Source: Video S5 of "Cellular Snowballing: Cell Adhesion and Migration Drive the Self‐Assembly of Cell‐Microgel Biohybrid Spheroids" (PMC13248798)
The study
The authors culture adherent mammalian cells with gelatin methacryloyl hydrogel microparticles (microgels) of different sizes, film the cultures, and study how cells and microgels interact over time, on open flat dishes and in U-bottom wells.

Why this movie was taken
It is a control for the open-dish ("geometrically unconstrained") experiments. It contains only NIH/3T3 mouse fibroblasts, with no microgels, in medium on a flat, untreated, low-adhesion substrate. Suspended NIH/3T3 cells are about 15 µm across. For the open-dish cultures the methods give 3 million cells in 5 mL per 60 mm Petri dish. Single greyscale transmitted-light panel, 10x objective, no fluorescent marker. The printed clock runs from 00h00m to 71h45m; the methods state images every 5 min for 72 h, but the distinct frames here appear to be about 15 min apart. Scale bar (lower right) 200 µm; the thin white line above the clock appears to be a progress bar. The paper does not identify the blurred dark spots in the field.

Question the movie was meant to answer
How do the fibroblasts behave over about three days when no microgels are present?

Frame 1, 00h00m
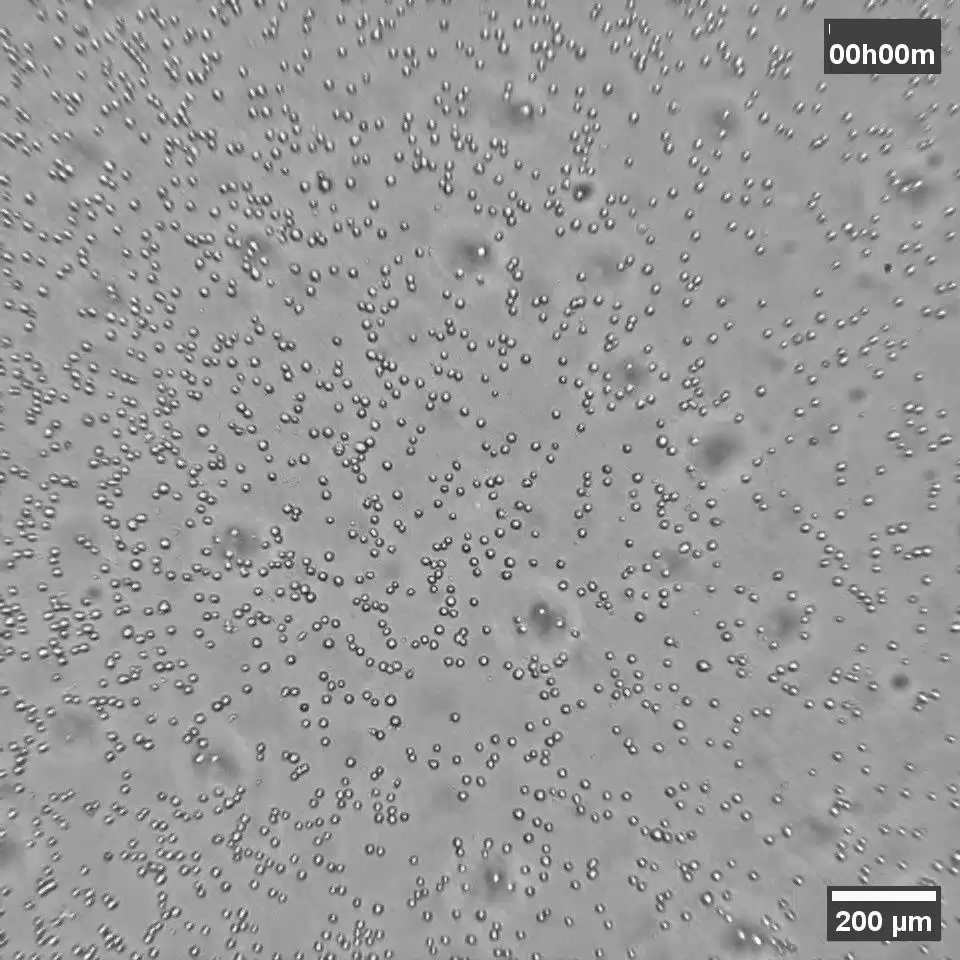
NIH/3T3 fibroblasts normally live attached: integrins grip matrix proteins such as fibronectin, actomyosin pulls against those anchors, and the cell flattens, spreads, crawls and receives survival and growth signals. Untreated, low-adhesion plastic offers few such anchors, so the main grip available is probably on other cells, through cadherins and matrix the fibroblasts secrete themselves. With no microgels to hold or pull on, this control tests what the cells do alone over three days: stay single, find enough footing to spread, gather into contractile clusters, or die from lack of anchorage.

At the start the fibroblasts are a freshly settled suspension. Nearly all are compact, refractile spheres of about the expected 15 µm, with no lamellae or protrusions visible, as expected when cortical tension rounds a cell that lacks adhesions. The stretched look of cells toward the field edges is probably optical, not early spreading. Most cells sit singly, with some pairs and short chains; at this density chance settling could explain these, so contact does not yet mean adhesion. Neighbours lie only a few cell diameters apart, so small movements could bring them together. The blurred dark spots lie out of focus and cannot be assigned to the culture. Shape alone cannot establish viability.

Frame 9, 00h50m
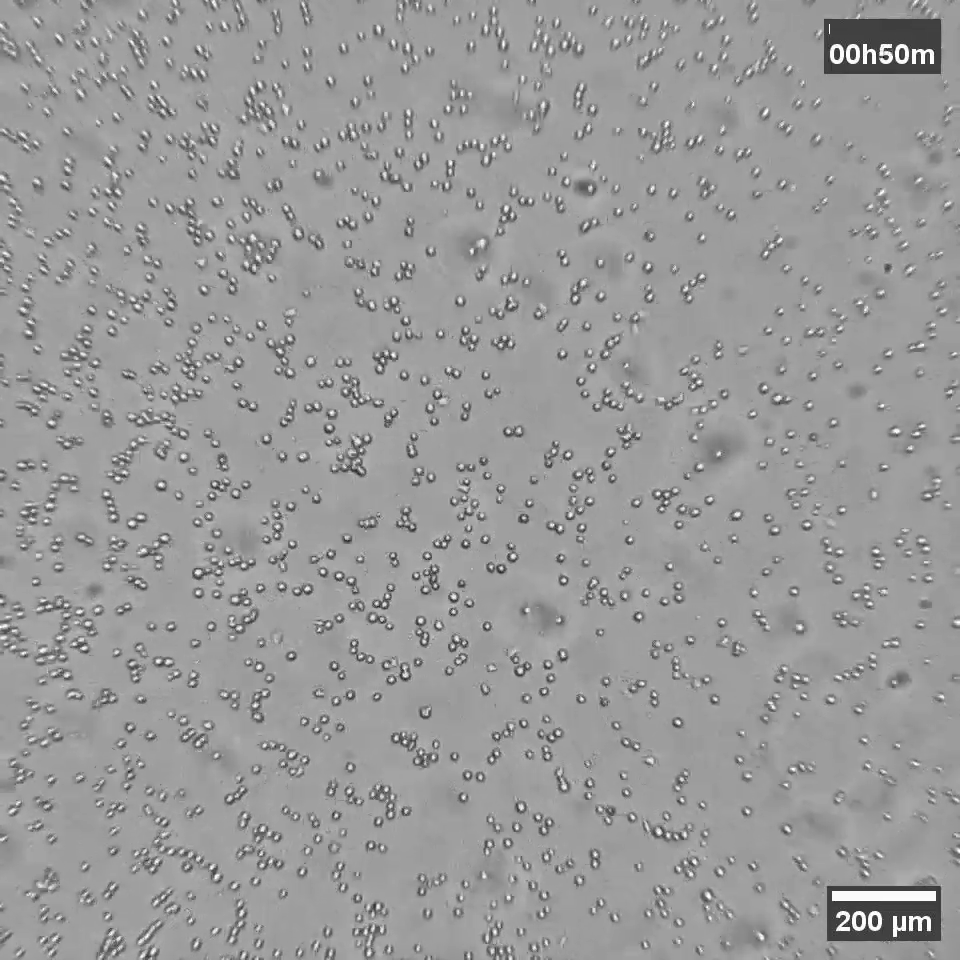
The fibroblasts are starting to gather, and some contacts now look adhesive. The evenly scattered singles have regrouped into more pairs, short chains and loose clusters, leaving cell-poor gaps between them. One group in the central region tightens within the first 15 minutes, then persists and gains members up to 50 minutes. This strengthens the case for cell–cell sticking there over the chance settling suggested earlier, although many cells remain single.

Nearly all cells are still round, without resolvable lamellae, so ordinary lamellipodial crawling is unlikely to bring most of them together. More probably, weakly held cells drift or roll with slight medium movement and stick on meeting; fine protrusions or blebbing, too small to resolve here, could help. Early N-cadherin bonds are plausible but not shown. The clusters remain open, with individual outlines visible, so there is no sign yet of strong contractile compaction. A few pale, irregular cells may be damaged or starting to flatten.

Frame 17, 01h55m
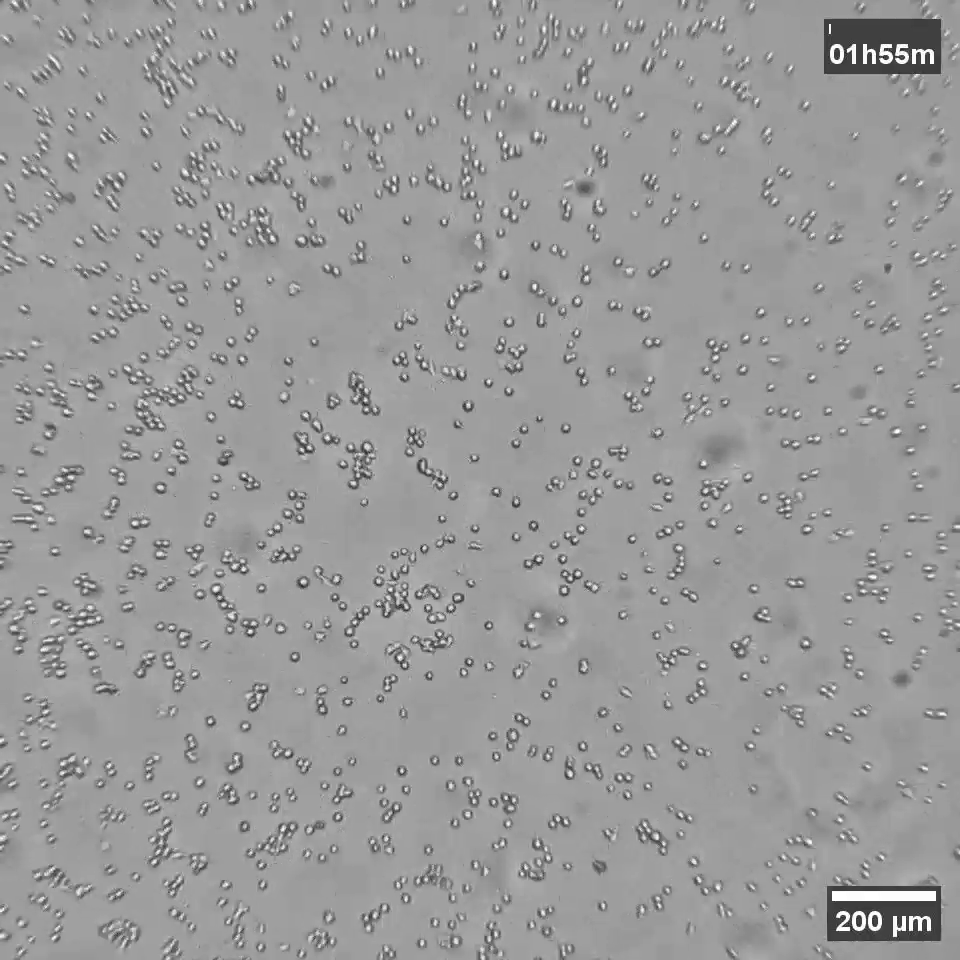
The fibroblasts keep aggregating, and contacts now last long enough to make adhesion the best explanation. Two neighbouring groups in the central region, including the one followed earlier, hold their places for over an hour and look somewhat denser, while surrounding singles and small chains rearrange. Below them, scattered cells and short chains gather into a larger, loose assembly, most noticeably in the last 10 to 15 minutes, as cell-poor gaps widen. Many singles remain.

Movement is uneven: many isolated round cells stay within a few micrometres over ten minutes, while others shift by 20 µm or more or join a neighbour. The fast movers outpace ordinary fibroblast crawling, but so many cells staying put argues against a field-wide current, so individual rolling or local drift followed by capture fits best. Pulling by connected cells may add to it, but is not resolved.

A few cells now look drawn out or pointed, and one narrow, stretched profile persists for about half an hour, so limited protrusion or weak attachment is likely; damage cannot be excluded for the pale ones. Outlines within clusters stay distinct, so strong compaction has not begun.

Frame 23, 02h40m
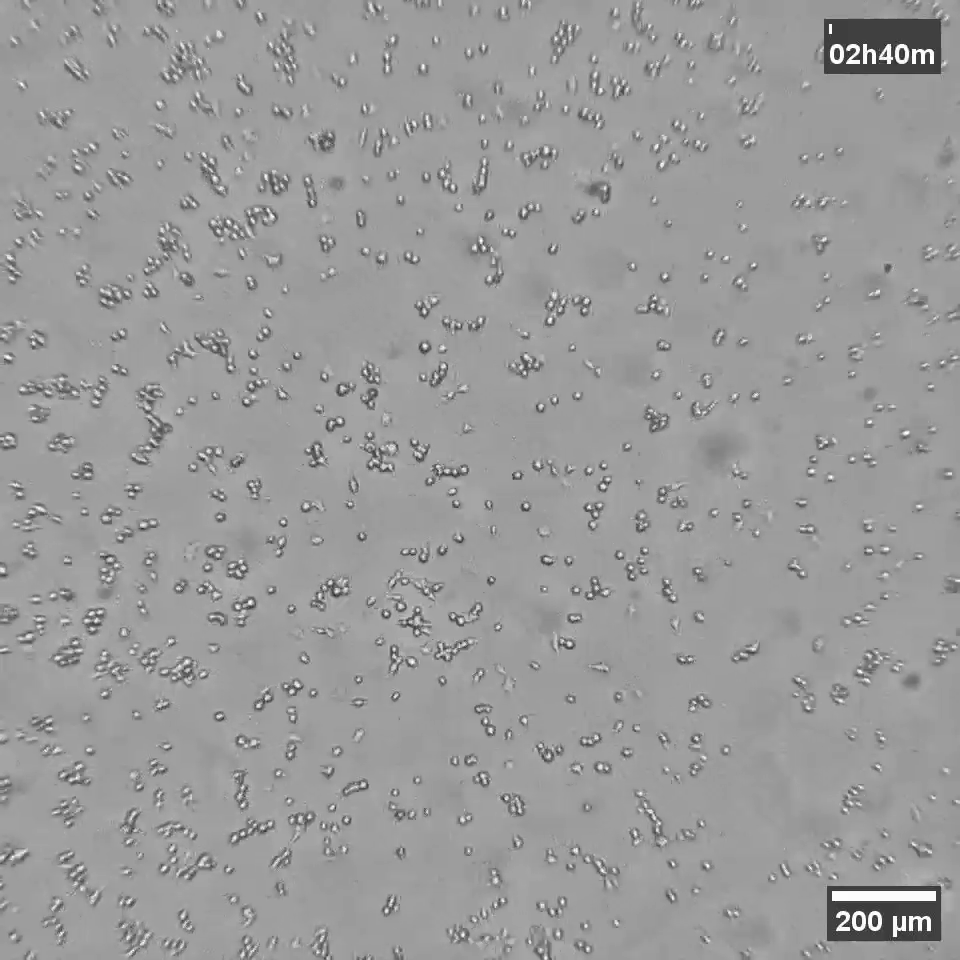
The fibroblasts are now doing two things at once: packing into small clusters and, in a growing minority, gripping the substrate. Loose groups left of centre draw into denser strands whose cells are harder to tell apart, which suggests broader cell–cell contacts and perhaps early actomyosin tightening. There are fewer singles, and the gaps are wider. The larger loose assembly noted below the two central groups did not consolidate as one mass; it broke into several smaller knots, so many of its contacts were weak. The central groups persist but change shape.

From about 02h15m, pale, pointed or angular cells become more common, both alone and at cluster edges. Their increasing number and low refractility favour attachment and early spreading over damage for many of them, although some could still be dying. Adhesive proteins from the medium or the cells probably coat the plastic enough for integrins to engage. Spread cells could anchor clusters, but most cells remain round and no pulling is resolved.

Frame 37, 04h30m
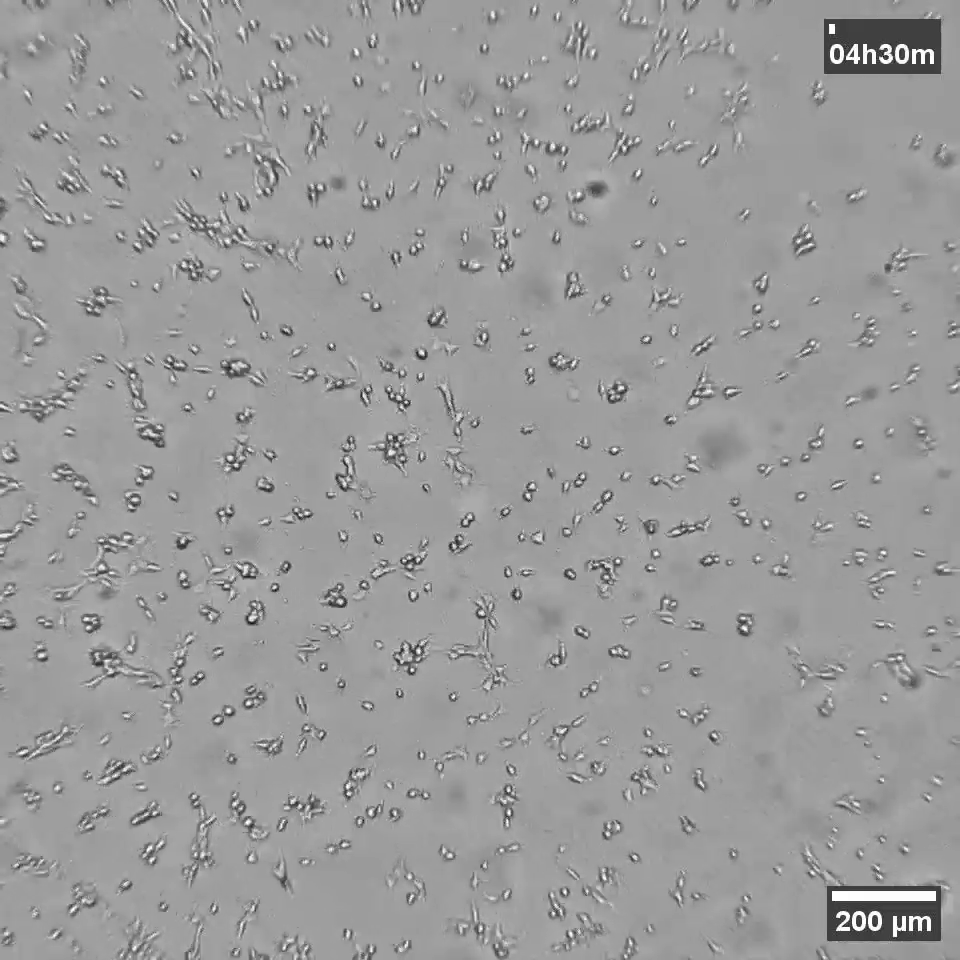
The fibroblasts are now clearly attaching, and spread cells are beginning to join the clusters into short strands. Spindle and star-shaped cells increase steadily from about 03h10m, and several clusters now bristle with tapered processes. This strengthens the case for attachment over damage for most of the pale cells. Integrins probably bind adsorbed serum proteins or secreted fibronectin, letting actin-driven protrusions form, while narrow shapes and the many remaining round cells suggest that footing is still limited or uneven.

Left of centre, a patch of pale cells flattens by 03h45m, then is drawn into branching strands and small knots by 04h30m. Other clusters tighten until their inner cell borders are hard to see. Actomyosin traction through cell–cell contacts could now contribute to gathering, alongside the passive capture inferred earlier, although force is not measured and migration along neighbours would look similar. Strands remain local, with no continuous network; the sparser side keeps more singles, probably because partners are farther apart.

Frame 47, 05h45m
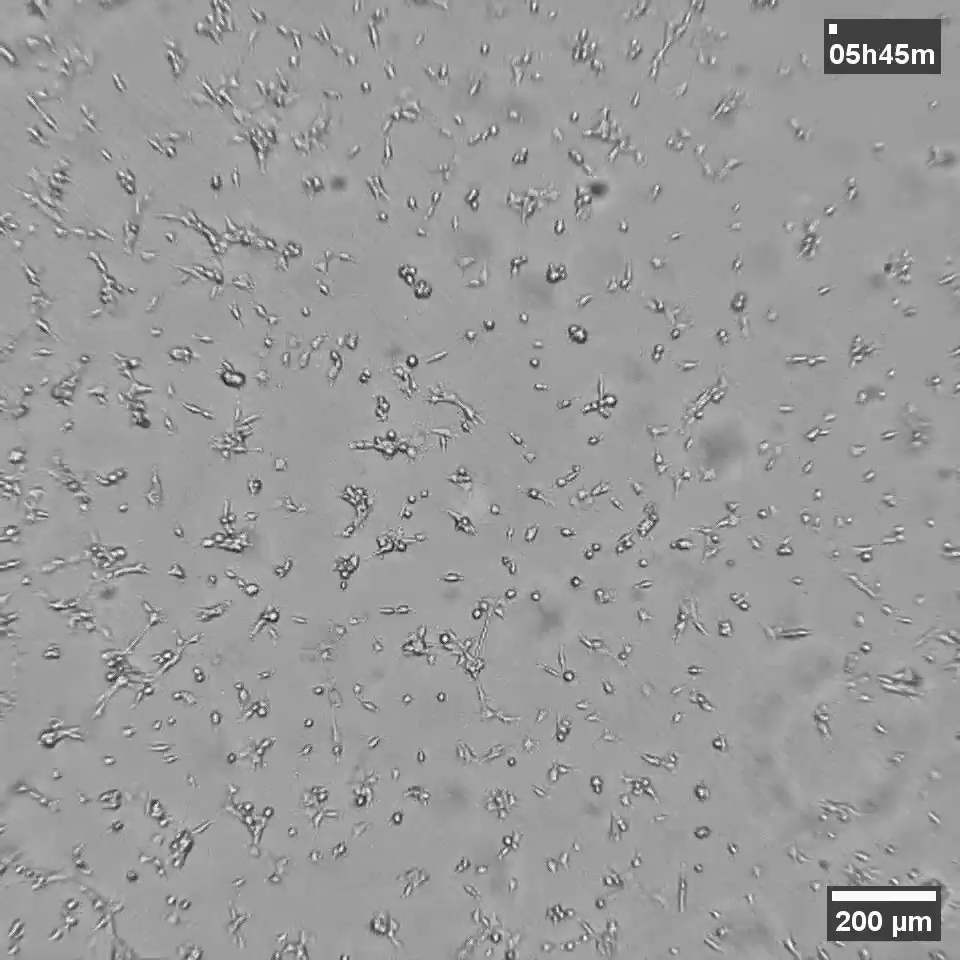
The fibroblasts are now sorting into two states, set by how the grip on the substrate balances against the grip on neighbours. More single cells become narrow spindles, so integrin attachment and actin-driven polarization are probably advancing, though broad spreading remains rare. Meanwhile several clusters become rounder and smoother, with inner borders hard to see, consistent with stronger cadherin contacts and cortical tension minimizing exposed surface.

The compact clusters stay mobile: one above the central group shifts by about 50 µm between 05h00m and 05h25m, and by 05h45m touches a neighbouring cluster. Its rounded outline suggests weak anchorage, so drift and capture still fit, although contact does not yet prove fusion.

The spiky groups instead hold position but remodel. The central one flattens into a row, a neighbouring strand swings round, and branched strands toward the lower left persist with long processes. Traction is likely here, but bonds remain reversible: a bridge above the central group stretches by 05h00m and is gone by 05h45m. No field-wide network has formed.

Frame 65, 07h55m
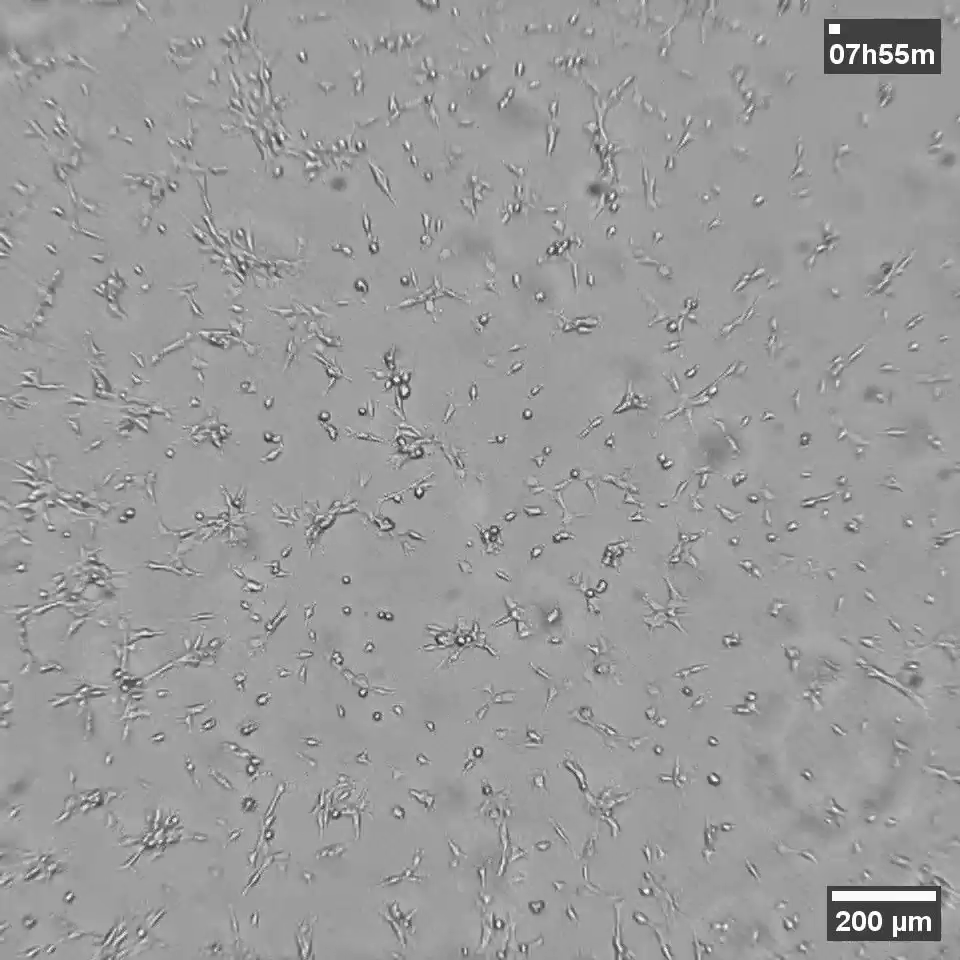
The fibroblasts' balance is shifting from grip on neighbours toward grip on the substrate, so the two states described at 05h45m were not fixed. Most of the smooth, rounded clusters are gone. One left of centre loosens from about 06h30m and, by 07h55m, lies as a flattened strand with tapered ends, as expected if its cells gained integrin footholds and actin-driven spreading overcame cortical tension.

Other groups become starbursts, with round cells near the middle and spindle cells radiating outward. Below centre, a drawn-out row first tightens into a knot by 06h50m, then bristles with processes and stays put. Radial spindles could be pulling inward or migrating out; the initial tightening favours traction, while the later splaying fits outward spreading.

Neighbouring groups left of centre repeatedly link, branch and rearrange, yet the long strand toward the lower left persists, probably because its ends are anchored. Round singles remain, and connections are still local.

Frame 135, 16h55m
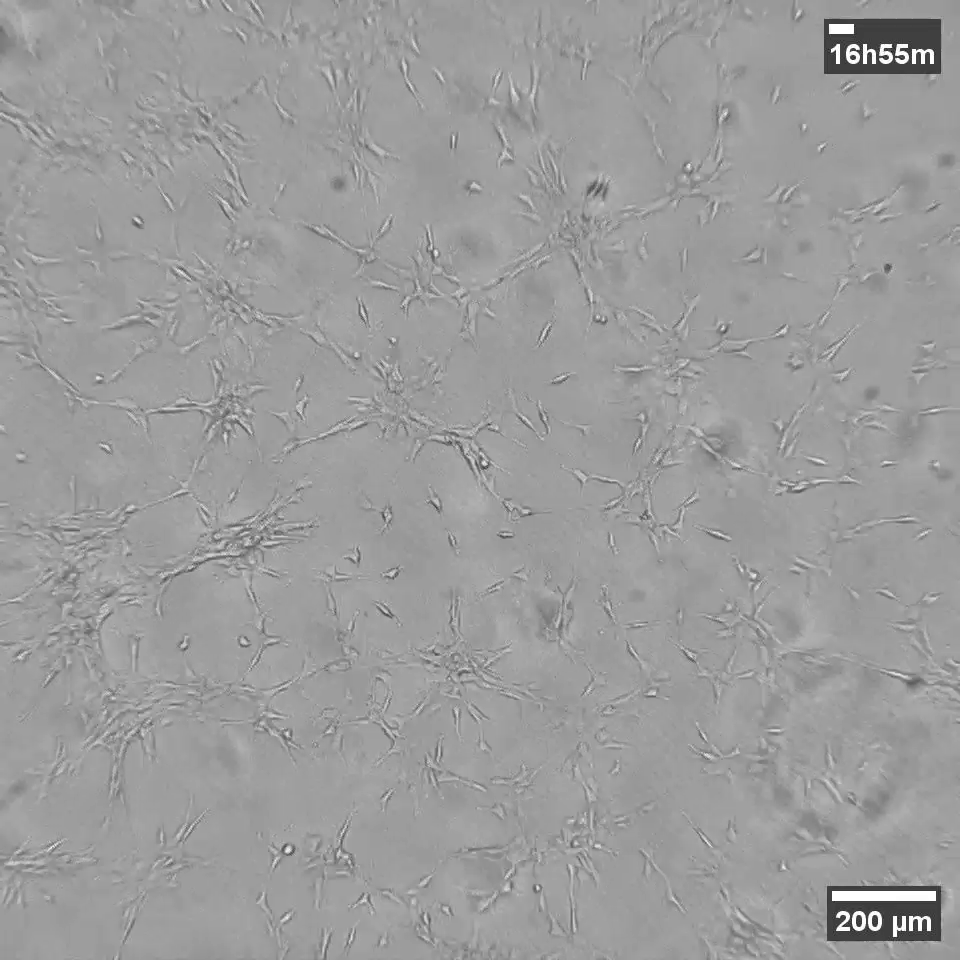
The fibroblasts have moved from local clusters to a partly connected network, with substrate grip and neighbour grip now working together rather than competing as the 07h55m note suggested. Round cells dwindle, mostly by about 14h00m, while spindle and star-shaped cells come to dominate, so most survivors have probably gained integrin footholds. The few remaining refractile spheres could be dividing, unattached or dying.

Starbursts become nodes joined by strands of end-to-end spindle cells around cell-poor spaces. Left of centre, two groups link, partly separate, then meet by 14h00m and become one aligned bundle joined to the mass at its left. Traction along the strands and migration guided by neighbours could both produce this.

Contraction remains reversible: a knot above that bundle tightens by 12h30m, then opens into a starburst by 15h30m and gains a bridge to its left, suggesting that anchored outer cells resist compaction. The network remains incomplete, especially on the sparser side.

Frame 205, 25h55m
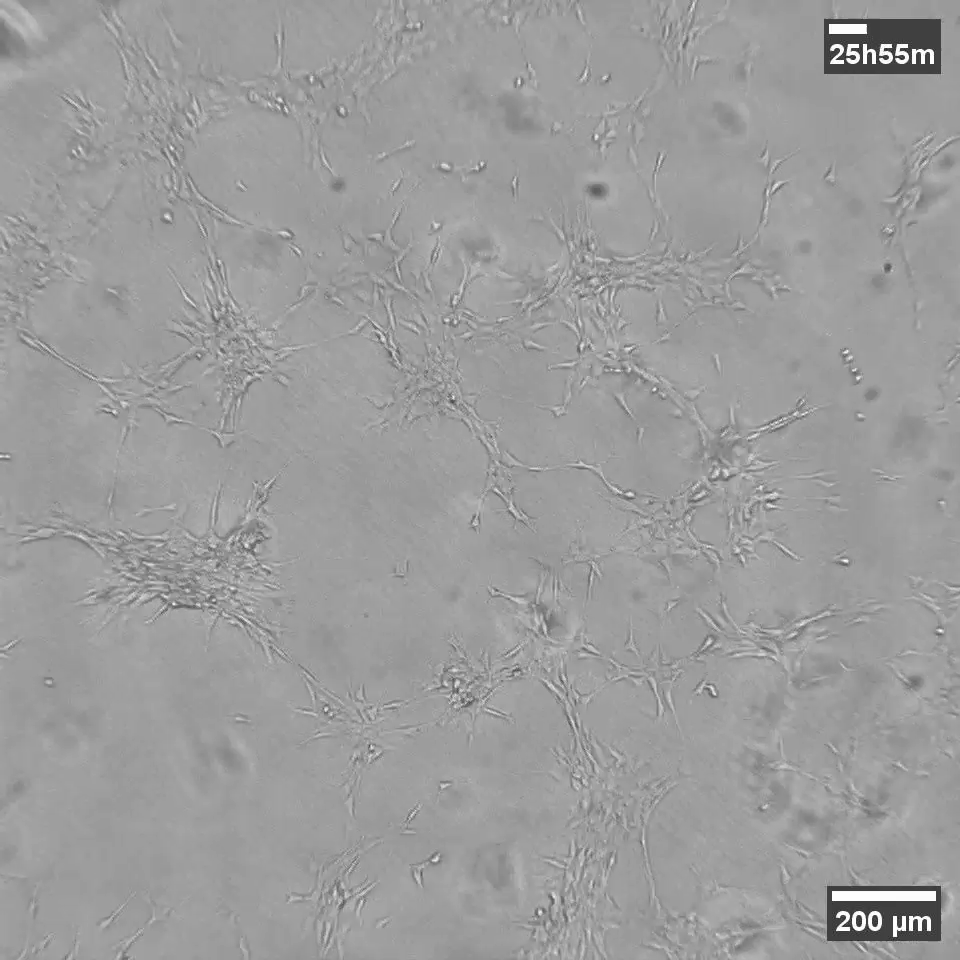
The fibroblast network is coarsening: neighbour grip and contraction are gaining on substrate grip, so fewer, larger nodes collect cells from widening empty spaces. Toward the lower left, the aligned bundle and its neighbouring mass merge by about 23h00m, while the strand below them is drawn in and its former ground is left bare. Above, two starbursts first join by a strand, then shorten into one node between their old positions, which favours mutual traction, although migration along the strand could contribute.

The load also breaks connections. The strand from the lower-left mass to the node above thins from about 23h20m. The one reaching to its right still spans the gap at 23h55m, is reduced to a row of rounded cells at 24h15m, and is gathered as a patch of round cells at the mass's edge by 24h25m. Anchor failure and recoil explain that sequence better than division or death, because the cells round where the strand had been. By 25h55m they form a denser knob. Anchored outer cells therefore slow compaction rather than prevent it. Radial spindles remain and new cords form toward the bottom, so footing is not lost everywhere.

